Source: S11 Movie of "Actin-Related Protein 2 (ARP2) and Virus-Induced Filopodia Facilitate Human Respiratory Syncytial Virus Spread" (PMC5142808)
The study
The authors use siRNA to deplete ARP2, part of the ARP2/3 complex that nucleates actin filaments, in human lung epithelial A549 cells, infect the cells with RSV, and test which steps of infection are affected.

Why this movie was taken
It is the ARP2-knockdown, infected condition in a set of four films of confluent monolayers (control or ARP2 siRNA, mock or RSV-GFP). Cells received ARP2 siRNA for 48 h, then RSV-GFP at MOI 0.1. Red: F-actin (stably expressed LifeAct-TagRFP). Green: GFP made from the viral genome, marking infected cells. Blue: nuclei (SiR-DNA dye; the blue display is inferred). Single panel, live confocal, 63x objective, one frame every 5 min. Stated imaging window 24 to 48 h after infection; the printed clock starts at 0 and ends at 20 h 35 min. The colour bar labelled "Time" is part of the overlay. No scale bar.

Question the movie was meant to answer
In a confluent ARP2-depleted monolayer, how do infected and uninfected cells behave over time, and does the number of GFP-positive cells or the state of the monolayer change?

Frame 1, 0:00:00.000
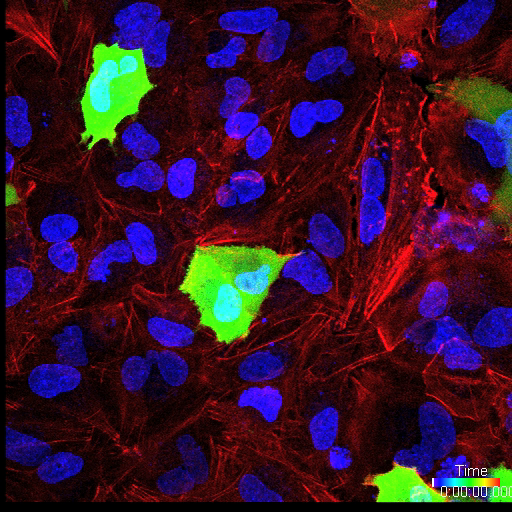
These are A549 lung epithelial cells packed into a monolayer, each held in shape by actin. ARP2/3 normally nucleates branched filaments, which push out lamellipodia and support cell junctions, while formins build straight bundles and filopodia. RSV enters by fusing its envelope with a host membrane and copies its RNA genome in the cytoplasm, so GFP reports viral gene expression. New virus assembles at the plasma membrane and can spread to neighbours; the viral fusion protein can also merge cells into syncytia. The film asks how infected cells behave, and whether infection spreads, when ARP2 is scarce.

About a day after infection, a few scattered cells express GFP strongly and others dimly, probably reflecting different stages or efficiencies of infection, while most neighbours show none. The bright cells have angular outlines with short, spiky projections. LifeAct shows straight stress fibres across many uninfected cells, as expected if bundled actin persists without much ARP2. The sheet is nearly continuous, with narrow gaps beside one elongated cell. What looks like one central infected cell with two nuclei is probably two abutting cells: GFP steps from bright to dimmer between them, a difference that shared cytoplasm would erase. Many nuclei are lobed, paired or accompanied by small fragments, even in GFP-negative cells, so infection need not be the cause; faulty division is one possibility.

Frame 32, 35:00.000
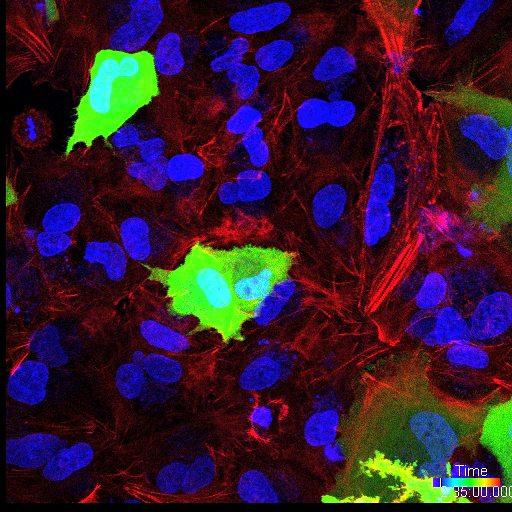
One more cell becomes GFP-positive: a large, previously dark cell beside the lower infected cells shows none at 10 min, dim even GFP throughout by 15 min, and most of its early rise by about 35 min. Because GFP must be made and mature, so sudden a rise probably means that it fused with an infected neighbour and shared its cytoplasm, although no merging boundary is visible. The bright cell overlapping it develops holes from about 55 min and then turns ragged and lacy, which could be retraction or early breakdown. A bright infected cell also moves in from the border beside them by 2 h 15 min.

Uninfected cells change too. One GFP-negative cell shrinks by about 1 h 45 min into a compact nucleus ringed by bright actin fragments, probably apoptosis, so death is not confined to strongly infected cells. Another rounds up late, its chromosomes aligned in a bar as at metaphase, opening a gap in the sheet; ARP2 depletion has not stopped mitotic entry. Meanwhile, the narrow gaps beside the elongated cell mostly close, and the brighter of the two central infected cells extends a slender protrusion, showing that its edge remains motile.

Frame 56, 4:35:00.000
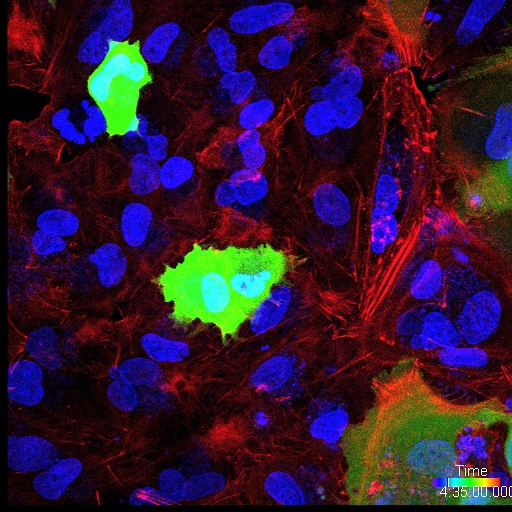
A failed or uneven division has probably just produced misshapen nuclei without infection. At 2 h 55 min the GFP-negative metaphase cell has elongated and holds two separate chromatin clusters, which fits anaphase. By 3 h 10 min its body thins to a narrow actin-lined neck leading to a part beside the upper infected cell, while the rest flattens back into the gap. The chromatin in that part reforms as a horseshoe of small lobes, then as two lobed clusters. This supports faulty division as a source of the lobed nuclei; chromosome missegregation would explain it, but whether cleavage was completed is not resolved.

The infected cell that turned lacy was breaking down rather than just retracting: by 3 h 05 min, within about 10 minutes, it gives way to scattered GFP and actin fragments. The large dim GFP cell beneath survives, with thick actin bundles along its border.

The upper infected cell withdraws its tail and shrinks its footprint but stays intact, and the brighter central one pulls in its slender protrusion, so both are still contractile. The dimmer central cell brightens gradually, as continuing viral expression would predict. The earlier apoptotic remnant is nearly cleared without a lasting hole. No new GFP-positive cell is evident, so spread is not detectable here.

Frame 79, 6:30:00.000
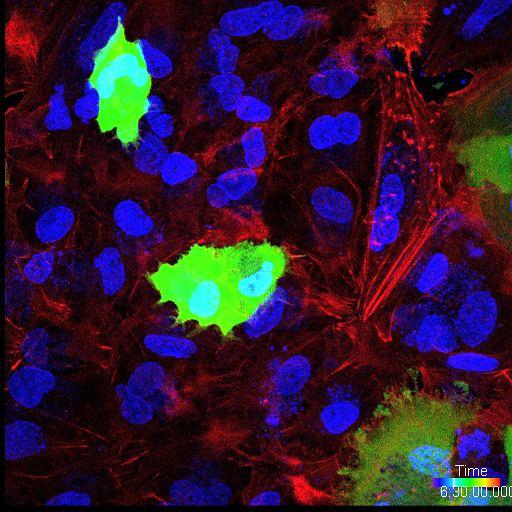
The large dim GFP cell suddenly loses its grip on its neighbours, then spreads again. Its thick border bundles hold until 6 h 05 min. Five minutes later the cell has pulled back, leaving bare space and small GFP fragments, and by 6 h 30 min it has refilled most of that gap. The bundles are then gone and the edge is ragged. Contraction outpacing adhesion would explain so abrupt a change, with fragments torn off or left behind. Retained GFP argues against membrane rupture, and refilling suggests an active cell, although swelling during early death remains possible.

The dim GFP cell at the top border also loses its straight bundles late, by 6 h 20 min, and retracts into a spiky rim, as the gap beside the elongated cell widens.

The upper bright cell regrows a pointed process. The gap near the failed division closes, and those nuclear lobes gather into smoother nuclei, suggesting nuclear re-formation. No new GFP-positive cell appears, so infected cells change their attachment here without detectable spread.

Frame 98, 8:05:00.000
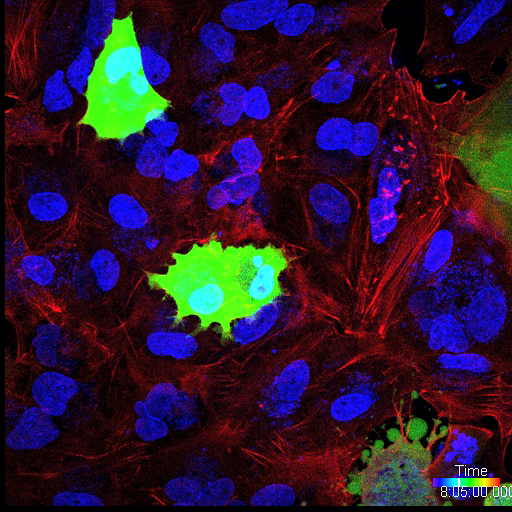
The large dim GFP cell now appears to be dying, so its refilling by 6 h 30 min was not lasting recovery. By 7 h it contracts again, leaving actin-rich retraction fibres that stay anchored as its body withdraws. Rounded, GFP-filled swellings appear at 8 h and crowd its edge by 8 h 05 min, while the cell body dims and its nucleus loses a clear outline. Blebbing as membrane detaches from the cortex, then failing membrane integrity, would explain this. The type of death is unresolved, and its neighbours have not closed the space.

The retracted dim GFP cell at the top border leaves the view by 6 h 45 min, opening a larger gap; it may have detached or moved away.

Strong GFP does not mean imminent collapse: the upper bright cell broadens its base, sending fine projections toward a neighbour before a pointed corner advances there, so it can still spread with ARP2 depleted. The two central cells hold their place. No new GFP-positive cell appears, so the sheet loses infected cells without visible spread.

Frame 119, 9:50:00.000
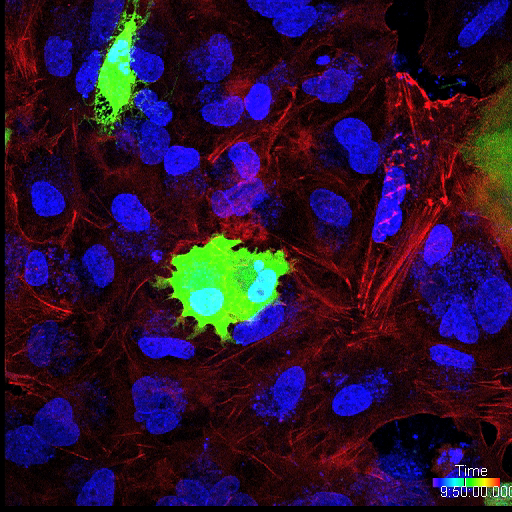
The large dim GFP cell dies by what looks like lysis. Its body and blebs fade together from 8 h 05 min, and GFP is essentially gone by 8 h 30 min while faint chromatin remains, as expected if the membrane ruptures and soluble GFP leaks out. LifeAct, which is held on filaments, fades later, over the next 15 minutes. No neighbour gains GFP as it goes. Neighbours border the empty space with a smooth actin edge but have not closed it. Beside it, the GFP-negative cell with a lumpy nucleus shrinks into a compact body, possibly dying too.

The upper bright cell spread only briefly. It holds its shape until 8 h 40 min, but by 9 h it has abruptly withdrawn, leaving a fringe of fine GFP-filled fibres. It then narrows and turns lacy, with thin threads still reaching neighbours. Contraction against persistent adhesions fits; the earlier lacy cell broke down, so this may be early death.

The central infected cells stay intact, exchanging a pointed corner for a broader edge. A GFP-positive sliver appears at the left border; an infected cell was cut by this border during the first hours, so movement into view is more likely than new infection.

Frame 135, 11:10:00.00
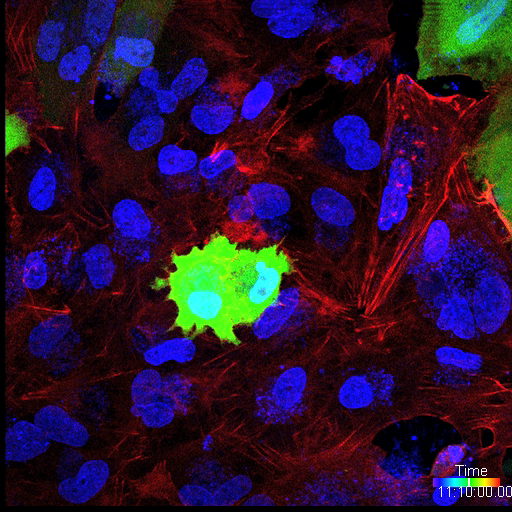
Infected cytoplasm now appears to pass into neighbours. The lacy upper cell is intact at 9 h 55 min and gone at 10 h, leaving GFP fragments and a small hole, and in that same five minutes three adjoining cells, dark before, fill with even GFP, nuclei included. New viral expression would rarely switch on so synchronously, and engulfed debris should stay punctate. Simple leakage is also less likely, since the large dim cell lost its GFP without filling any neighbour. The infected cell, whose threads still reached these neighbours, therefore probably fused with them through the viral fusion protein, diluting its GFP. The transfer does not establish infection in every recipient: the faintest of the three fades nearly to background within about an hour, while the other two stay dim.

Beside the upper-right gap, another cell goes from no obvious GFP at 10 h 15 min to dim by 10 h 30 min and bright by 10 h 45 min. Fusion with an infected cell at or beyond the border is likely.

The sliver at the left border widens into a bright cell, so movement or spreading into view is likely. The central pair stays stable. Late on, a GFP-negative nucleus becomes compact and lumpy as a gap opens nearby; death and mitotic entry both remain possible.

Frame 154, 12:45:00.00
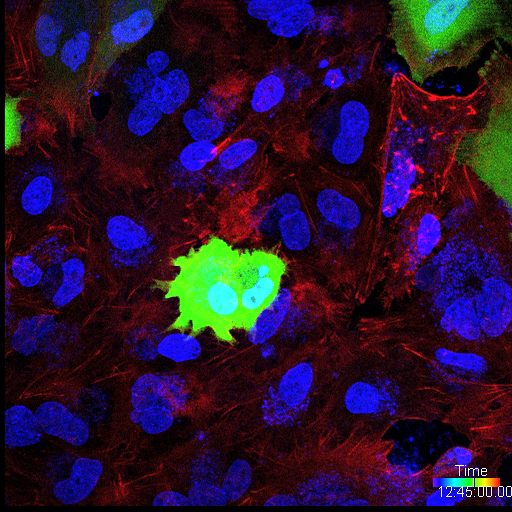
The GFP-negative cell beside the elongated one abruptly loses its hold. Its long stress fibres converge on a pointed anchor until 12 h 35 min; five minutes later they are gone, a gap opens at the anchor, and the cell has drawn in around its oval nucleus, fringed with fine actin fibres. Such speed suggests that adhesions failed under contraction rather than slow depolymerisation. The elongated cell itself keeps its shape and its actin arc along the upper gap.

The compact, lumpy nucleus noted earlier shrinks into small bodies, favouring apoptosis over mitosis, and neighbours seal the gap beside it. They also slowly narrow the hole left by the lysed cell, showing that repair continues with ARP2 depleted.

The bright upper-right cell advances across the gap on one side while a new gap separates it from its GFP-positive neighbour. The central infected cells hold their spiky outline, their nuclei drawing closer. The two remaining dim recipients at upper left have not brightened, consistent with shared, diluted GFP. A cell beside the lysis hole shows a trace of rising GFP from about 12 h 15 min, still too faint to be sure of.

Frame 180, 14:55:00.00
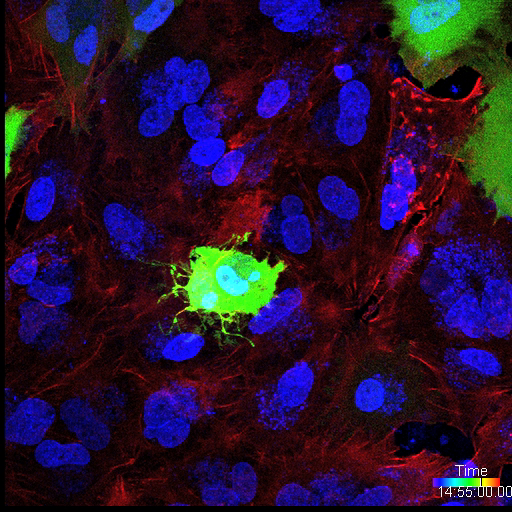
The brighter of the two central infected cells, stable for over 13 hours, now loses its hold. The pair keeps its broad spiky outline until 13 h 30 min, then this cell contracts by 13 h 45 min, when an actin-rich seam shows clearly between it and its partner. Its margin frays by about 14 h and draws out into long, branched, GFP-filled threads by 14 h 35 min, as the nuclei are displaced. Membrane tethers left at persistent adhesions would explain these better than new filopodia. Retained bright GFP argues against lysis; earlier cells that turned lacy then disappeared, but its fate is still open. Its partner keeps a compact, smoother edge.

The GFP-negative cell that lost its bundles narrows into a thin spindle by 13 h 30 min, trailing actin fibres, and its nucleus later dims and narrows. Neighbours then narrow the gaps, and the small upper-left hole closes.

The cell beside the lysis hole is now clearly, if faintly, GFP-positive, having brightened steadily through the interval with no donor evident. A slow rise fits new viral expression better than a single transfer by fusion.

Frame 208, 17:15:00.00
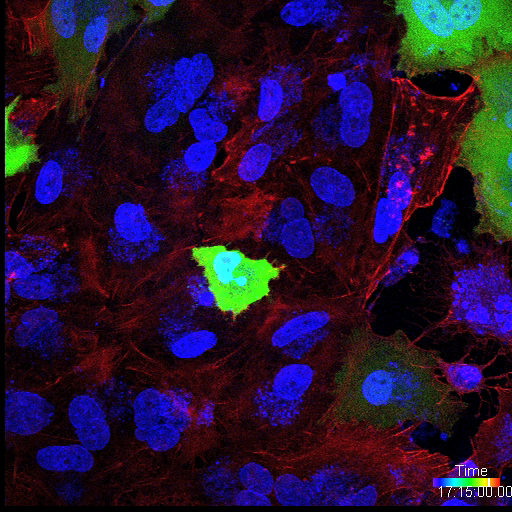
The sheet now tears mainly through the loss of cells with no visible GFP. Beside the lysis hole, one contracts by 16 h 05 min, remaining tethered by branched actin fibres. The large, lobed-nucleus cell above it holds until 16 h 40 min; five minutes later it has pulled away, opening a wide gap and leaving a chromatin body behind, and it re-spreads only a little. Its rounded swellings at 17 h 15 min suggest early death. Lost support from the first cell may have overloaded its adhesions, with weak attachment under ARP2 depletion a possible contributor. The elongated cell keeps long bundles along its exposed edge, so it still bears tension.

The frayed central infected cell dies. Between 15 h 50 min and 15 h 55 min its body and threads lose their GFP, leaving small GFP-filled swellings that clear soon after and a chromatin body without GFP. Sudden membrane rupture would explain this, and no neighbour fills with GFP. Its partner stays compact and bright, so the two had not merged their cytoplasm.

The faintly GFP-positive cell brightens gradually while spreading, further favouring new viral expression. The upper-right infected cell shows a second nucleus, through fusion or movement into view.

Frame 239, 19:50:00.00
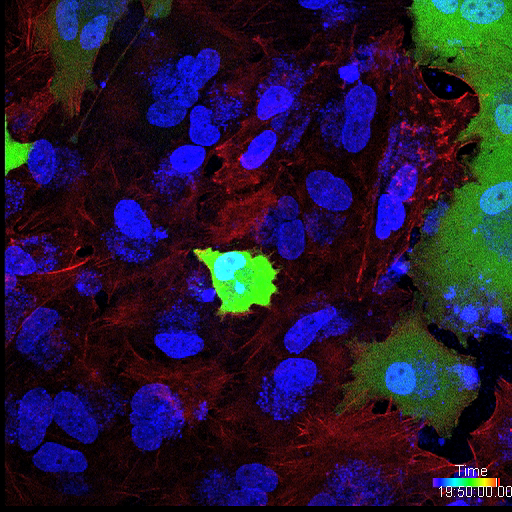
Infected cells now repair the tear left by uninfected ones. The GFP-positive cell at the right border creeps into the gap at first, then advances faster from about 17 h 30 min behind a ragged, finely spiked edge, its nucleus following, and fills most of the space by 19 h. Free space and residual or ARP2-independent actin assembly probably permit this spreading; fibroblasts depleted of ARP3 spread more, not less [PMC7882613]. The dim GFP cell below brightens and extends toward it, further supporting ongoing viral expression.

The early death suspected in the large, lobed-nucleus cell is now likely: it breaks into a few round, chromatin-containing bodies. The advancing cell overlaps them, and the dim cell overlaps the other contracted cell's remnant, but engulfment is unproven. The elongated cell loses its long border bundles as the gap fills, consistent with reduced tension.

At left, a GFP-negative cell contracts abruptly by 17 h 25 min and shrinks into an actin-ringed remnant by 18 h 05 min, probably apoptosis. Neighbours seal most of the opening, with bright actin along one edge. The surviving central infected cell stays compact, and no new GFP-positive cell appears.

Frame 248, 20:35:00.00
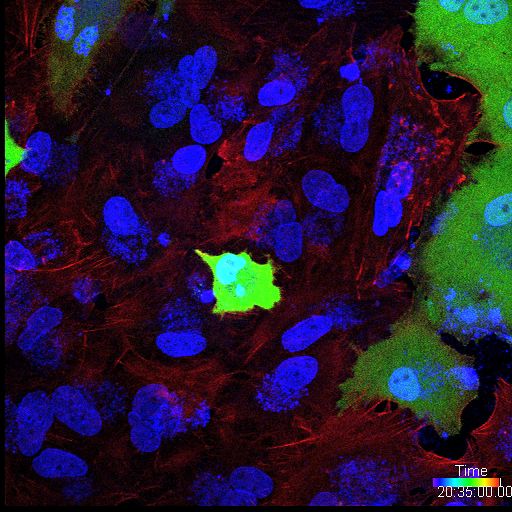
The dim, two-nucleus GFP cell at upper left, a probable fusion recipient, changes state at the end. Its body contracts first, at about 20 h 15 min, drawing back behind a fine, spiky fringe and losing its straight bundles. Its nuclei stay smooth until about 20 h 25 min, then within roughly 10 minutes become smaller and mottled together. Contraction into a fringe preceded loss in other infected cells, so early death is the likelier reading, but synchronous mitotic entry in a shared cytoplasm could look similar, and the film ends before deciding.

On the right, repair stalls. The advancing infected cell draws back slightly from the elongated cell, while the dim cell below reaches it and closes part of the space between them. The gaps below remain open, and the dead cell's chromatin bodies are not cleared. The surviving central infected cell only reshapes its edge.

No new GFP-positive cell appears. Over the film, GFP spread stays local, mostly through apparent fusion, while infected and uninfected cells are both lost. Attributing this to ARP2 loss or RSV needs the other three films.

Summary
RSV makes GFP from its genome in infected A549 cells, while contractile actin and adhesions hold the monolayer together; ARP2 depletion should limit branched-actin assembly. Infected cells followed different fates. A large cell filled with dim GFP at 15 min, probably by fusion, contracted at 6 h 10 min, refilled its gap, then blebbed and lost its GFP by 8 h 30 min, probably through lysis. The upper bright cell retracted by 9 h and vanished at 10 h as three adjoining cells gained even, dim GFP, probably through fusion. Of two abutting central cells, the brighter frayed into threads by 14 h 35 min and died by 15 h 55 min; its initially dimmer partner survived. One cell near the lysis hole gained GFP gradually from about 12 h 15 min, favouring new viral expression. Uninfected cells also failed: one left mitosis with misshapen nuclei near 3 h 15 min, several probably died, and the loss of two opened a wide tear at 16 h 45 min. A GFP-positive cell filled much of it by 19 h, but gaps remained.

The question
The movie answers partly. Infected and uninfected cells both retract, and some of each die; both can also spread or help close gaps. GFP-positive cells show no clear net increase: a handful are visible at 0 h and at 20 h 35 min, because losses (3 h 05 min, 8 h 30 min, 10 h, 15 h 55 min) offset apparent fusion recipients (15 min, 10 h, and another from 10 h 15 min), one cell with gradually rising GFP and cells entering from the borders. GFP-covered area roughly doubles, from about 7% to 13% of the field, much of it at the end as border cells spread into view. Infection thus spreads only locally. The nearly continuous sheet at 0 h has open gaps at right by 20 h 35 min, about 1% of the field. In the companion control-siRNA RSV film, GFP area grows from about 5% to 20% and bare area likewise; the mock ARP2-siRNA film stays nearly gap-free. That fits weaker spread with ARP2 depleted, but the control field holds far fewer nuclei and each film is one field, so these outcomes cannot be assigned to ARP2 loss or RSV.

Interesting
1. Granular SiR-DNA signal builds up beside many nuclei, including in GFP-negative cells, roughly tripling over the first 10 h and then levelling off. It also builds up in both mock films, so neither RSV nor ARP2 loss is needed. Dye trapped in lysosomes is my leading guess, with cytoplasmic DNA possible. Co-stain with LAMP1 and a DNA antibody, and image undyed cells.

2. The surviving central infected cell keeps a mottled, GFP-poor zone beside its nucleus from 0 h to at least 16 h 15 min. The zone is fairly certain, its identity unknown: viral inclusions, or a Golgi or lysosome cluster excluding GFP. Stain RSV N and P proteins, GM130 and LAMP1.

3. Three bright infected cells frayed into lace or threads for about one to two hours before vanishing within minutes (by 3 h 05 min, 10 h and 15 h 55 min), yet only the second visibly filled several dark neighbours at that moment. Fraying may be a common prelude to death, with fusion an occasional outcome. GFP brightness alone does not predict survival, since a dim cell also lysed. Confidence is low, with few cells. Track many cells with a death dye, mix differently labelled cells to detect fusion, and add a fusion inhibitor.

